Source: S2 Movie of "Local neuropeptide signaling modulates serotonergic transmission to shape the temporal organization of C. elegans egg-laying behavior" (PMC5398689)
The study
The authors use genetics, drugs and light- or histamine-gated channels in adult hermaphrodite C. elegans to ask how the uv1 cells, four neurosecretory cells close to the vulva, and neuropeptides affect the timing of egg-laying, which alternates between short active phases and long inactive phases.

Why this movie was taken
It tests uv1 activation in a double mutant lacking two neuropeptide precursor genes, nlp-7 and flp-11; S1 Movie is the control with both genes intact. The worm expresses channelrhodopsin (ChR2::YFP) from ocr-2 regulatory sequences, in uv1 and in a few sensory neurons near the head. It is raised on retinal and moves freely on an agar plate. Blue light (5 s, 100 W/m2) is given just after the first egg-laying event of an active phase. Single greyscale view under a dissecting microscope; no fluorescent reporter is being read. Black numbers mark egg-laying events; blue text marks the timing and duration of the light. Played 6x faster than real time; no scale given.

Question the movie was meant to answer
How do egg-laying and movement in this double mutant compare before, during and after the blue light?

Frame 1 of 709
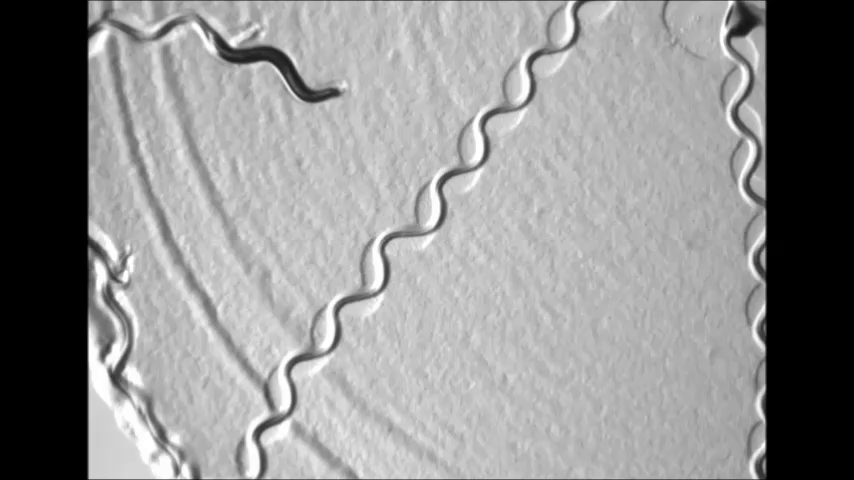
The egg-laying circuit surrounds the vulva at mid-body of this adult hermaphrodite. Serotonergic HSN neurons promote the active phase, and with the cholinergic VC neurons they act on the vulval muscles, whose contraction expels eggs from the uterus. The four uv1 cells sit where uterus meets vulva, probably well placed to be deformed by passing eggs. In other work they release tyramine, which inhibits HSN, and they also express neuropeptides, so they could feed back to end an active phase. Here channelrhodopsin will let light depolarise uv1 just after a first egg; with nlp-7 and flp-11 missing, the test is whether that signal still delays further laying. Head sensory neurons carry the channel too, so any change in crawling may come from them rather than uv1.

For now the worm is in its pre-stimulus state. Its body holds a shallow S-bend, the posture of alternating dorsal and ventral muscle contraction, and it lies at the end of a wavy groove, probably its own track, which would mean it has been crawling forward. The long sinusoidal grooves elsewhere record earlier crawling by this or other worms. No egg number or light label has appeared, so this single frame cannot tell us the circuit's phase.

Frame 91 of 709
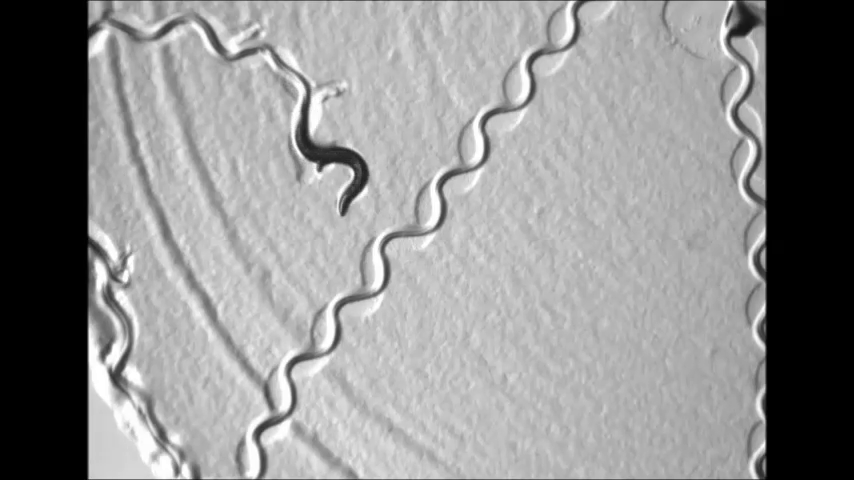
The worm is exploring with intermittent forward crawling, so its motor circuit is working before any light. It first draws its head back from a short spur and sets off on a new heading, then advances little while the head probes, and finally bends sharply and crawls on. The spurs left beside the track are probably marks of these head probes. The deepening S-bend carries the body along behind the head, and the fresh groove behind the tail confirms that the wavy track is its own. Command interneurons and head motor neurons probably drive these pauses and turns; no light label has appeared, so channelrhodopsin need not be involved.

A small bump now projects from the inner side of the mid-body bend, about where the vulva lies. It may be an egg emerging as the vulval muscles contract, but it sits beside a head-probe mark and carries no egg number, so the start of an active phase is not yet established.

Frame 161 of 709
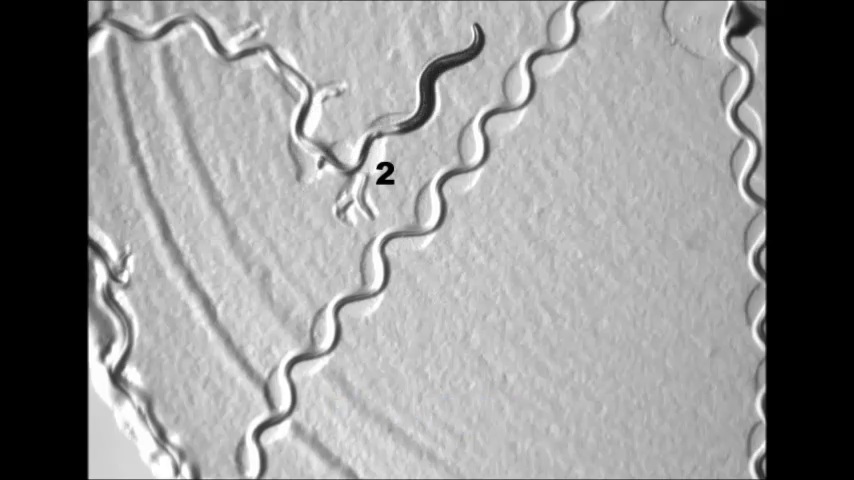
The egg-laying circuit enters an active phase and keeps going despite uv1 stimulation. The vulval bump was indeed the first egg: it is numbered almost at once and stays on the agar as the worm leaves. Blue light follows while the vulval region still lies near that egg. A second egg is numbered in the first new image after the light ends, about 1 s later if the light label spans the 5 s pulse. Its site lay beside the mid-body in the last lit image and behind the vulva in the next, so release probably came about as the light went off. Depolarising uv1 has therefore not blocked the next effective contraction of the vulval muscles. That fits loss of an inhibitory signal carried by NLP-7 or FLP-11 peptides, but one worm without its control cannot establish it.

The worm already backs by about a tenth of its length after egg one, before the light. Under the light it backs a little more, lifts its head out of the probe marks, swings it to the other side and crawls forward by about a third of its length per image, faster than at any earlier point. Channelrhodopsin in head sensory neurons, or the worm's own avoidance of blue light, may drive the turn and the burst of speed, but the retreat began without light.

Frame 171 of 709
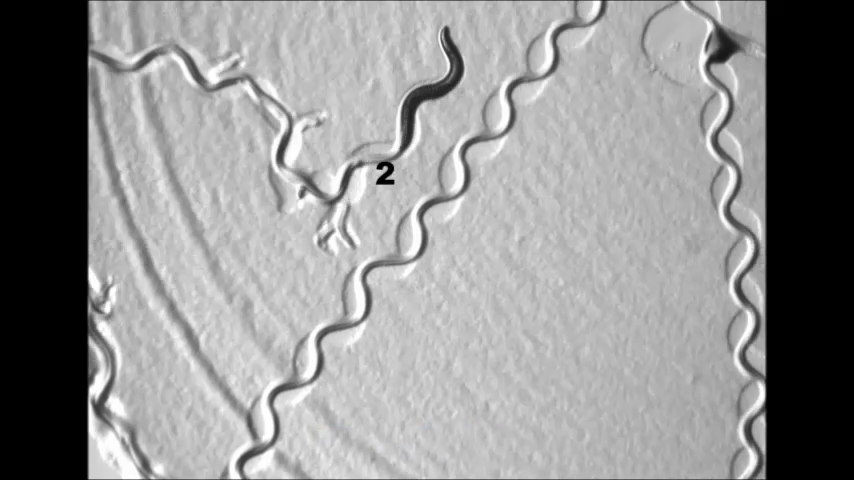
The locomotor circuit keeps driving forward crawling now that the light has ended, but the burst is fading. The body gains about a fifth of its length, where it gained about a third per image during and just after the light, and the head swings into the next bend. The tail clears the kink where a small nub sits on the track, probably the second egg. Dorsal and ventral body-wall muscles must be contracting in turn along the body, driven by motor neurons. Neither ChR2 stimulation nor loss of the peptides has therefore left a lasting defect in forward crawling.

No third egg is numbered. This short gap does not show that uv1 has ended the active phase, because vulval muscles contract intermittently and an egg must also be in position. In other work, worms move forward faster before and during egg-laying, a coupling that requires HSN (PMC10081309) and in which AVF interneurons have been implicated. That could contribute to this run, but so could a lingering response to the light.

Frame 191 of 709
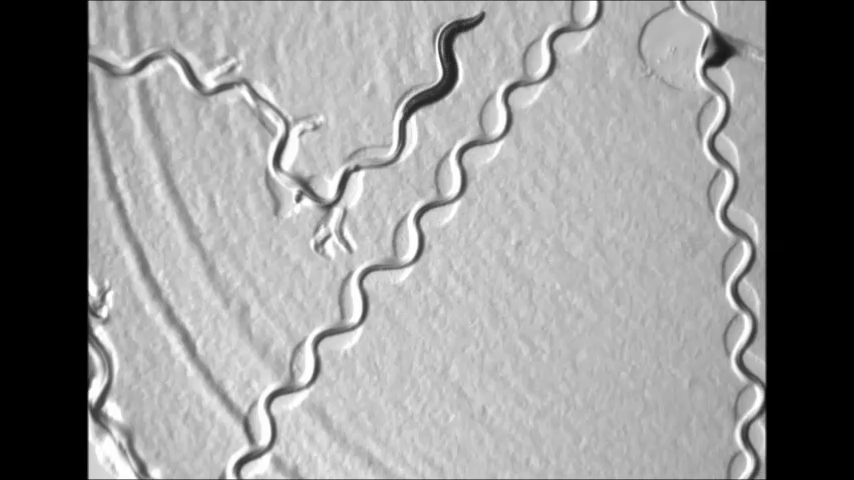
The locomotor circuit keeps driving forward crawling, but more slowly. The worm again advances by about a fifth of its length, this time over an interval twice as long. The head swings across to begin a bend on the opposite side, and the rest of the body slides through bends that stay nearly fixed on the agar. The muscle wave is therefore still passing from head to tail with little slip. The pace has fallen steadily since the light, which suits a fading response to it, but a fading boost from egg-laying or normal variation would look the same; one worm cannot separate these.

The egg-laying circuit expels no numbered third egg. The probable second egg remains at the track kink behind the tail, which supports that identification. The pause may mean only that the vulval muscles are between effective contractions or that no egg is in position. A delayed uv1 effect remains possible, since uv1 should still have its tyramine in this mutant.

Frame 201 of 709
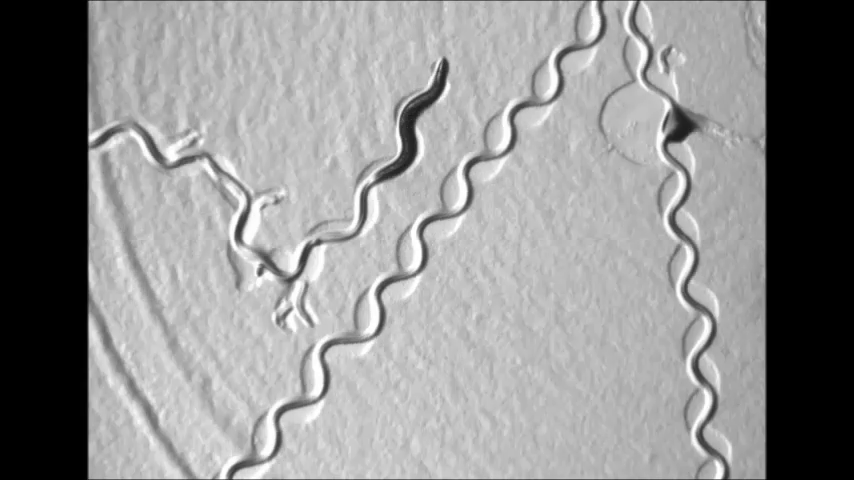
The locomotor circuit keeps the worm crawling forward at about the same modest pace, or slightly faster. Against the fixed track marks, because the whole field has shifted, the worm gains roughly a sixth of its length. The head, which had been angled to one side, now swings back the other way and starts the next bend, while the body moves on through the earlier bends. Head motor neurons are probably switching contraction from dorsal to ventral neck muscles or the reverse, with body motor neurons passing the wave toward the tail. The pace has not fallen further, so the slowing after the light has levelled off rather than becoming a progressive loss of drive.

The egg-laying circuit releases no numbered third egg, and no new object lies on the fresh stretch of track. The pause after egg two is lengthening, but it is still too short to separate a normal gap between vulval muscle contractions from the end of the active phase.

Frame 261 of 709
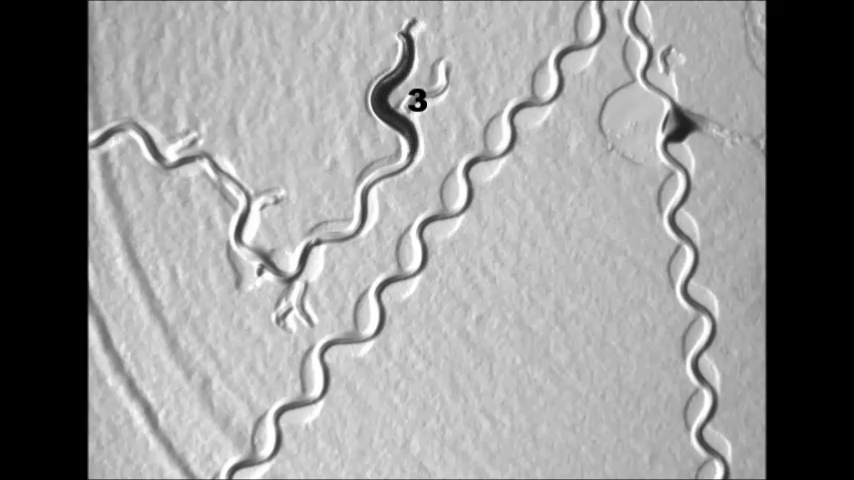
The egg-laying circuit is still in its active phase: a third egg is numbered on the inner side of the mid-body bend, probably at the vulva. The gap after egg two was therefore a pause between effective vulval muscle contractions, about 13 s if the light label spans the 5 s pulse. Depolarising uv1 has not shut the circuit down in this double mutant, which weakens the idea of a delayed block, for instance through tyramine. As before, the comparison with the control must decide whether the missing peptides are the reason.

The locomotor circuit first interrupts its forward run. The worm backs by about a third of its length along its own groove, leaving an empty spur ahead, bends its head sharply to the other side and crawls off on a new heading. Backward command interneurons such as AVA probably drive this; with no light label showing, it looks spontaneous. The body is still advancing when egg three is marked, and only then stops and slips slightly back. In other work worms move forward faster before and during egg-laying (PMC10081309), while VC neurons slow locomotion during release (PMC5142809); an advance that ends at the egg fits both, but worms also stop without laying.

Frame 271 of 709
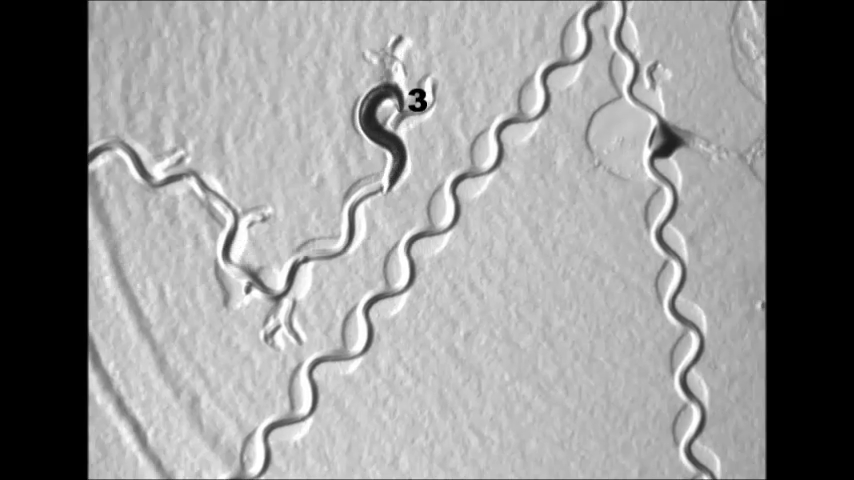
The locomotor circuit begins a sharp reorientation right after egg three is marked. The worm pulls its head out of the fresh probe marks, leaving them empty ahead, and curls its front end into a hook, while its mid-body stays in nearly the same groove and its tail gains no ground. It has probably backed up slightly and then bent. The head swings to the side where egg three was numbered, so if the vulva faces that way, this is a ventral bend. In other work, deep ventral head bends after short reversals are driven by head motor neurons such as SMD and RIV. No light label is showing, so this turn is probably spontaneous, and similar to those seen before the light.

The egg-laying circuit expels no fourth numbered egg, and egg three itself cannot be clearly separated from the groove beside the vulval region. This brief interval says nothing about whether the active phase is ending.

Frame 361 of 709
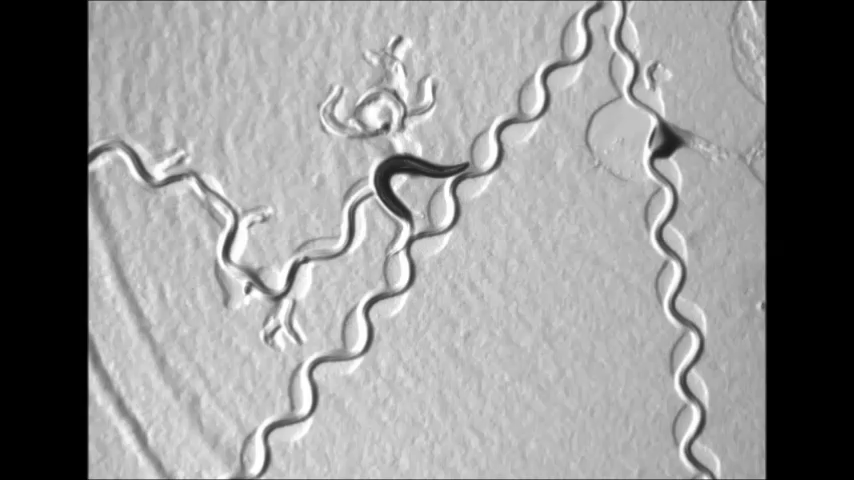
The locomotor circuit is repeatedly reorienting rather than driving a sustained run. The worm deepens its hook until the front closes into a ring, an omega-like bend, but it does not crawl out along that new heading. It backs out with its tail leaving the old groove, points its head to the opposite side and advances briefly, then reverses again and pauses almost still. It finally backs up further, swings its head to the side of the original ring and begins forward crawling. The empty ring, side spur and tail groove record these switches. Backward command neurons such as AVA and forward ones such as AVB probably trade control, with head motor neurons setting the bends. No light label appears, so ChR2 need not be involved.

The egg-laying circuit releases no numbered fourth egg; a dark speck on the vacated ring may be egg three, uncertainly. Vigorous reversals and bends alone therefore do not bring out another egg, but whether the active phase has ended remains open.

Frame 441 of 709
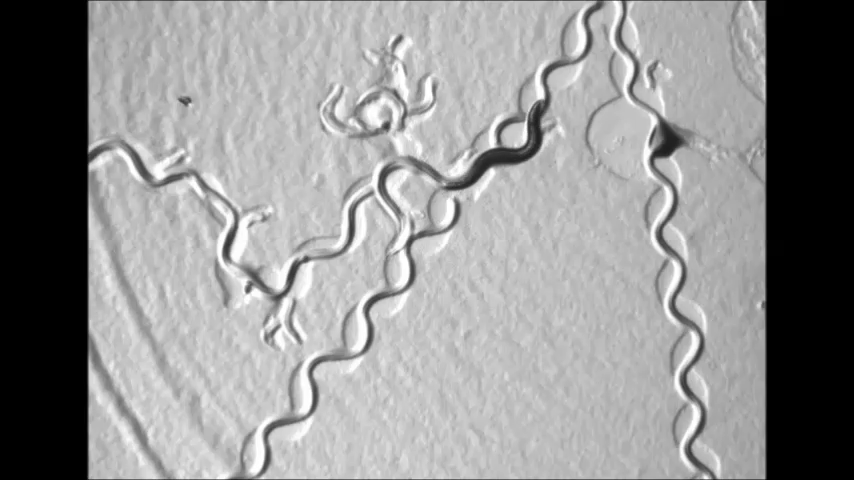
The locomotor circuit comes out of its run of reversals into a forward run with brief pauses. The worm first leaves a short spur ahead of its head, then bends the head sharply to the other side. It next surges forward by roughly two-thirds of a body length along its path, pulling its tail out of the ring-side groove, and nearly stalls. The head then leaves a small probe mark and swings back to enter the older wavy track, with the body following. Forward command neurons such as AVB have probably regained control, while head motor neurons set each bend; the old groove may also guide the head mechanically.

The egg-laying circuit releases no numbered fourth egg, and none is evident on the fresh track. The pause since egg three now exceeds that between eggs two and three, so the active phase may be ending, but a longer gap between effective vulval contractions remains possible. The speck left on the ring stays put, consistent with, but not proving, that it is egg three.

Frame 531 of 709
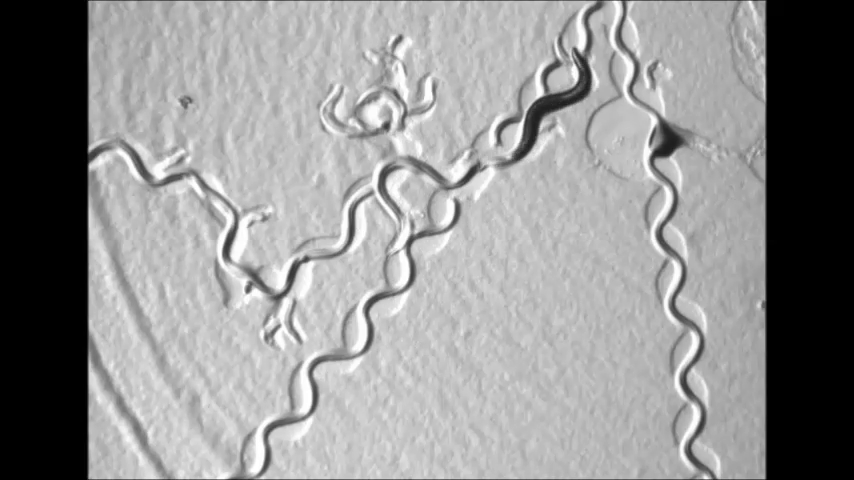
The locomotor circuit still favours forward crawling, but in short bouts, with a net gain of roughly half a body length. The head first swings out of the older track, and the body follows it across in two advances, laying bends that weave around that track. This weakens my earlier suggestion that the old groove guides the head; the worm's own head and body motor neurons probably set the rhythm. After bending its head to one side, the worm backs up by about a quarter of its length, leaving an empty spur ahead, and swings the head out to the opposite side. It then edges forward with the head bent back the first way. Forward drive has probably yielded briefly to backward command neurons; no light label shows, so the switch looks spontaneous.

The egg-laying circuit releases no numbered fourth egg. A small dark fleck on the groove behind the tail is more likely a track disturbance. The pause since egg three is now more than twice that between eggs two and three, making an end to the active phase more plausible, though still unproven.

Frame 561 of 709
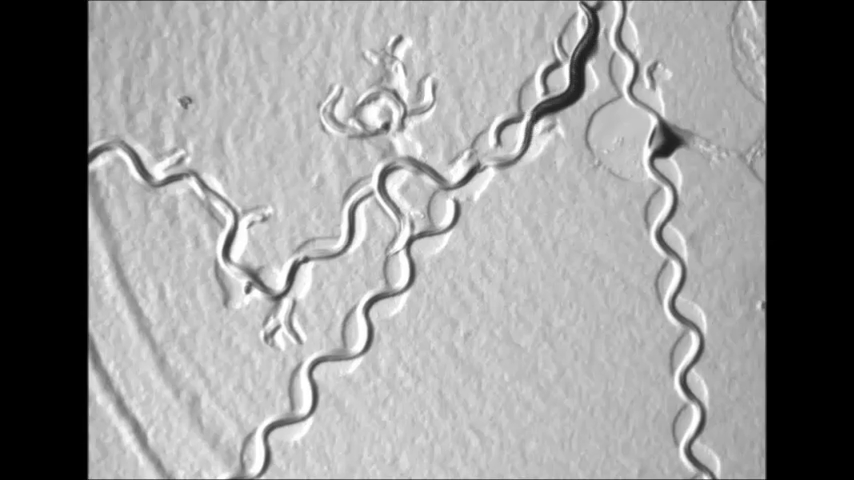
The locomotor circuit turns the hesitant edging forward into a slow, steady run, carrying the worm ahead by roughly a third of its length without a visible reversal. The head first swings out of its tight bend across to the other side, straightens as the worm advances, then starts to curve back, while the mid-body slides through a nearly fixed bend and the tail follows in the same groove. Head motor neurons have probably switched contraction between dorsal and ventral neck muscles and back again, and the forward command neurons have regained control from the backward ones. The previous stall was therefore brief, and coordinated crawling persists well after the light in this double mutant.

The egg-laying circuit releases no numbered fourth egg, and none is evident on the groove the tail has just vacated. Forward crawling alone is thus not accompanied by laying here. The longer silence favours an inactive phase, but it cannot show whether uv1 feedback, an empty exit position in the uterus or low HSN drive is responsible.

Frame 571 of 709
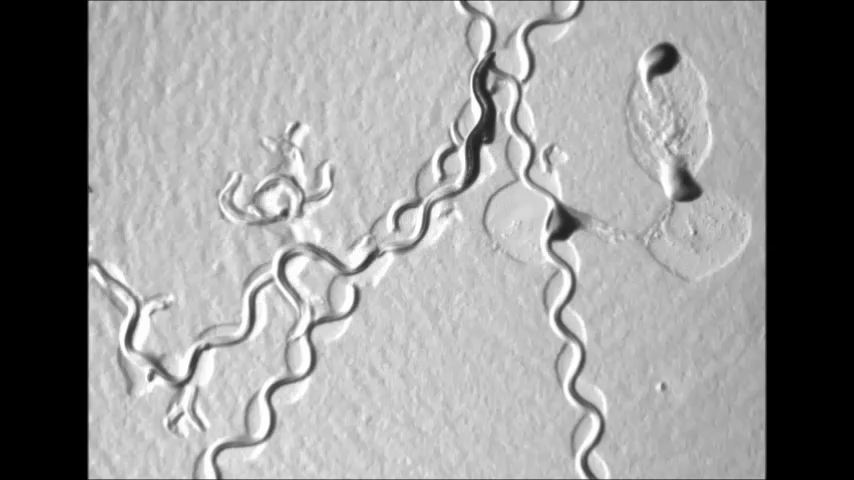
The egg-laying circuit may be producing a fourth egg. A blunt, dark bump with an abrupt edge now projects from one side of the mid-body, about where the vulva should lie. It resembles the early sign of egg one, when contracting vulval muscles were probably pushing an egg out. If it is an egg, the active phase has not ended, or a new one is starting, and the long silence was only a pause. That would weaken my recent leaning toward an inactive phase. But the bump has no number and could be a shaded groove edge, so it must persist on the agar once the worm leaves.

The locomotor circuit keeps the worm crawling forward. Judged against fixed track marks, its rear narrows and slides up the groove by about a fifth of a body length, while its head reaches a junction with older tracks. The net movement is forward, so any egg release would accompany, or closely follow, a forward run, although a brief reversal could fall unseen between these two images.

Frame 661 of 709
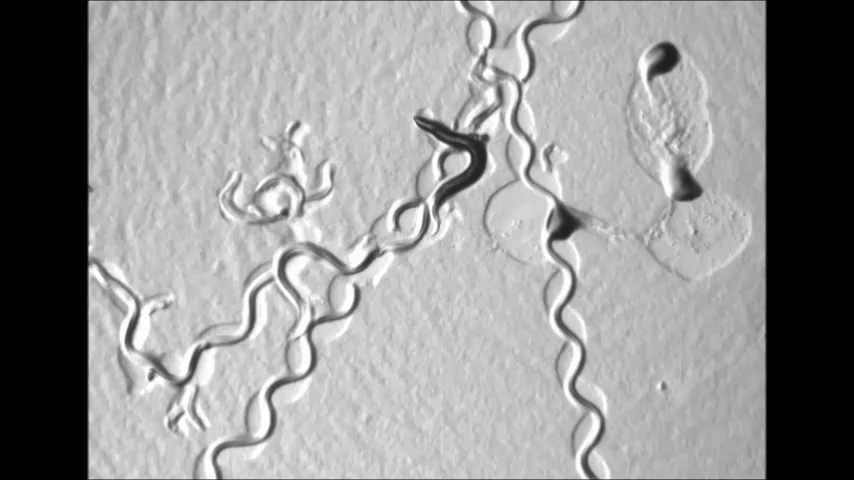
The egg-laying circuit has expelled a fourth egg, so the vulval muscles were still working and the long silence was a pause. The bump on the mid-body is now numbered, and a small dark object stays at nearly the same spot on the agar as the worm slides back past it, as a laid egg should. My leaning toward an inactive phase was wrong. Laying has now followed the uv1 stimulus three times in this double mutant. That suggests no lasting inhibition, though the roughly threefold longer gap before egg four could still reflect weak feedback or slow egg positioning.

The locomotor circuit almost stops as the egg is marked, then backs in steps, with a short halt partway, for nearly half a body length in all. A run that ends at the egg was also seen with egg three, so release may slow the worm. The head next curls into a hook and opens out on a new heading. Backward neurons such as AVA probably drive the retreat before forward drive resumes; no light label shows. The hook turns away from the egg's side, so this is probably a dorsal bend, unlike the probable ventral turn after egg three.

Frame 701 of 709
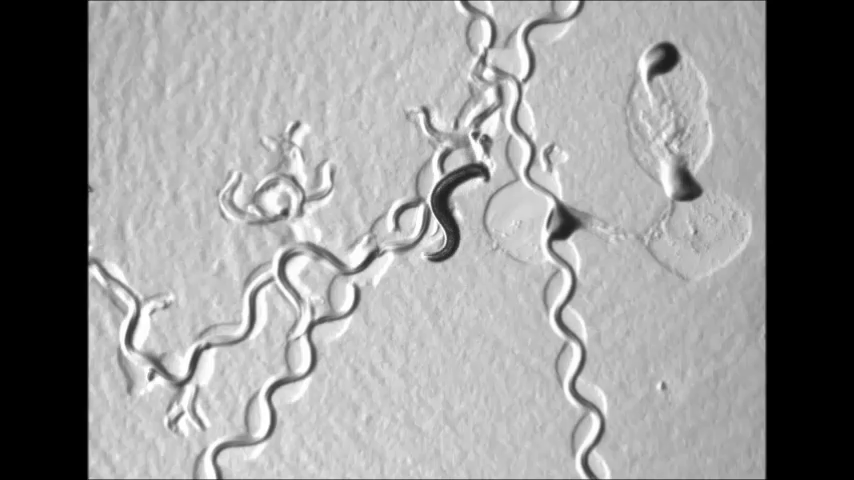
The locomotor circuit ends the movie with another reversal and reorientation. The worm probes with its head, swinging it one way and back while the mid-body and tail hardly move. It then backs quickly by about two-fifths of its length, and a little more, roughly half in all, leaving its forward groove empty while the tail presses out a new path. As the tail curls further back, the head swings sharply to the side where egg four was laid, so this is probably a ventral bend, opposite to the last hook. Backward neurons such as AVA probably drive the retreat and head motor neurons the bend; no light label shows.

The egg-laying circuit releases no numbered fifth egg. Egg four stays on the agar as the head slides back past it, confirming release; the second dark mark beside it lies where the head tip had just rested and is probably a head-probe pit, though a second egg cannot be excluded. This double mutant thus laid three eggs after uv1 stimulation and still crawled, reversed and turned. That fits weakened uv1 inhibition, but attributing it to the missing peptides needs the control and more animals.

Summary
In the egg-laying circuit, HSN and VC neurons drive the vulval muscles. In other work passing eggs activate uv1 cells, which feed back inhibition, partly through tyramine (PMC5142809). Times are frame numbers. The movie shows a new image only every 10 frames. If the light label (frames 107–143) spans the 5 s pulse, 10 frames are about 1.3 s; this scale is approximate.

The worm first crawls forward intermittently with head probes. A vulval bump at frame 91 proves to be egg one, numbered at 93. The worm backs slightly, blue light follows, and egg two is numbered at 153, in the first new image after the light. A fast forward run slows through frames 161–201, then a reversal and turn precede egg three, numbered at 253. The worm next reverses and bends repeatedly (271–361), then returns to forward runs with pauses and a reversal (to about 561). Egg four appears at 571, is numbered at 573 and remains on the agar. Reversals and turns end the movie. Command and head motor neurons probably drive these switches, but no neural activity is measured.

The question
In this double mutant, egg-laying continues after light: one egg before, none numbered during, and three after (8, 108 and 428 frames after the label ends). The egg 2–3 gap is 100 frames and the egg 3–4 gap 320. The control worm of S1 Movie also gets light just after its first egg, but no second egg is numbered in the remaining 474 frames, a window that would hold all three mutant eggs.

Before light the mutant advances intermittently, probes, and backs slightly after egg one. During light it backs a little more, swings its head and crawls forward by about a third of its length per image, faster than before. The speed falls to about a tenth by frames 171–191. Afterwards it crawls, reverses and turns, with no lasting paralysis. The control also backs up and turns around the light, then makes long forward runs. A light response in both, but continued laying only in the mutant, fits loss of uv1 inhibition carried by these peptides. One worm of each kind, without repeats or a no-retinal control, cannot prove it, and nothing here reports uv1 activity.

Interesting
1. Eggs one, three and four are each marked as a forward advance gives way to a near-stop or slight retreat (91–101, 251–261, 571–591); egg two, laid during the fast run around light offset, is not. VC neurons slow locomotion during release in other work (PMC5142809) and may do so here. Confidence is low to moderate, because the worm also stops without laying. Align speed to many egg events, then repeat with VC or uv1 silenced and in *tdc-1* mutants.

2. Laying resumes after a gap about three times longer than the previous one (253–573). Residual tyramine inhibition, slow egg positioning or ordinary variability could explain it. The delay is clear, but its cause is not. Compare gap distributions with and without retinal, add *tdc-1* loss, and image vulval muscle calcium and uterine eggs.

3. The worm's fastest sustained run begins under the light and fades within about 40 frames of its end (121–191). ChR2-bearing head neurons or native blue-light avoidance may drive it. Confidence is moderate for the speeding, low for the cause; the retreat began before the light. Test no-retinal animals, *lite-1* mutants, and light restricted to the head or vulva.

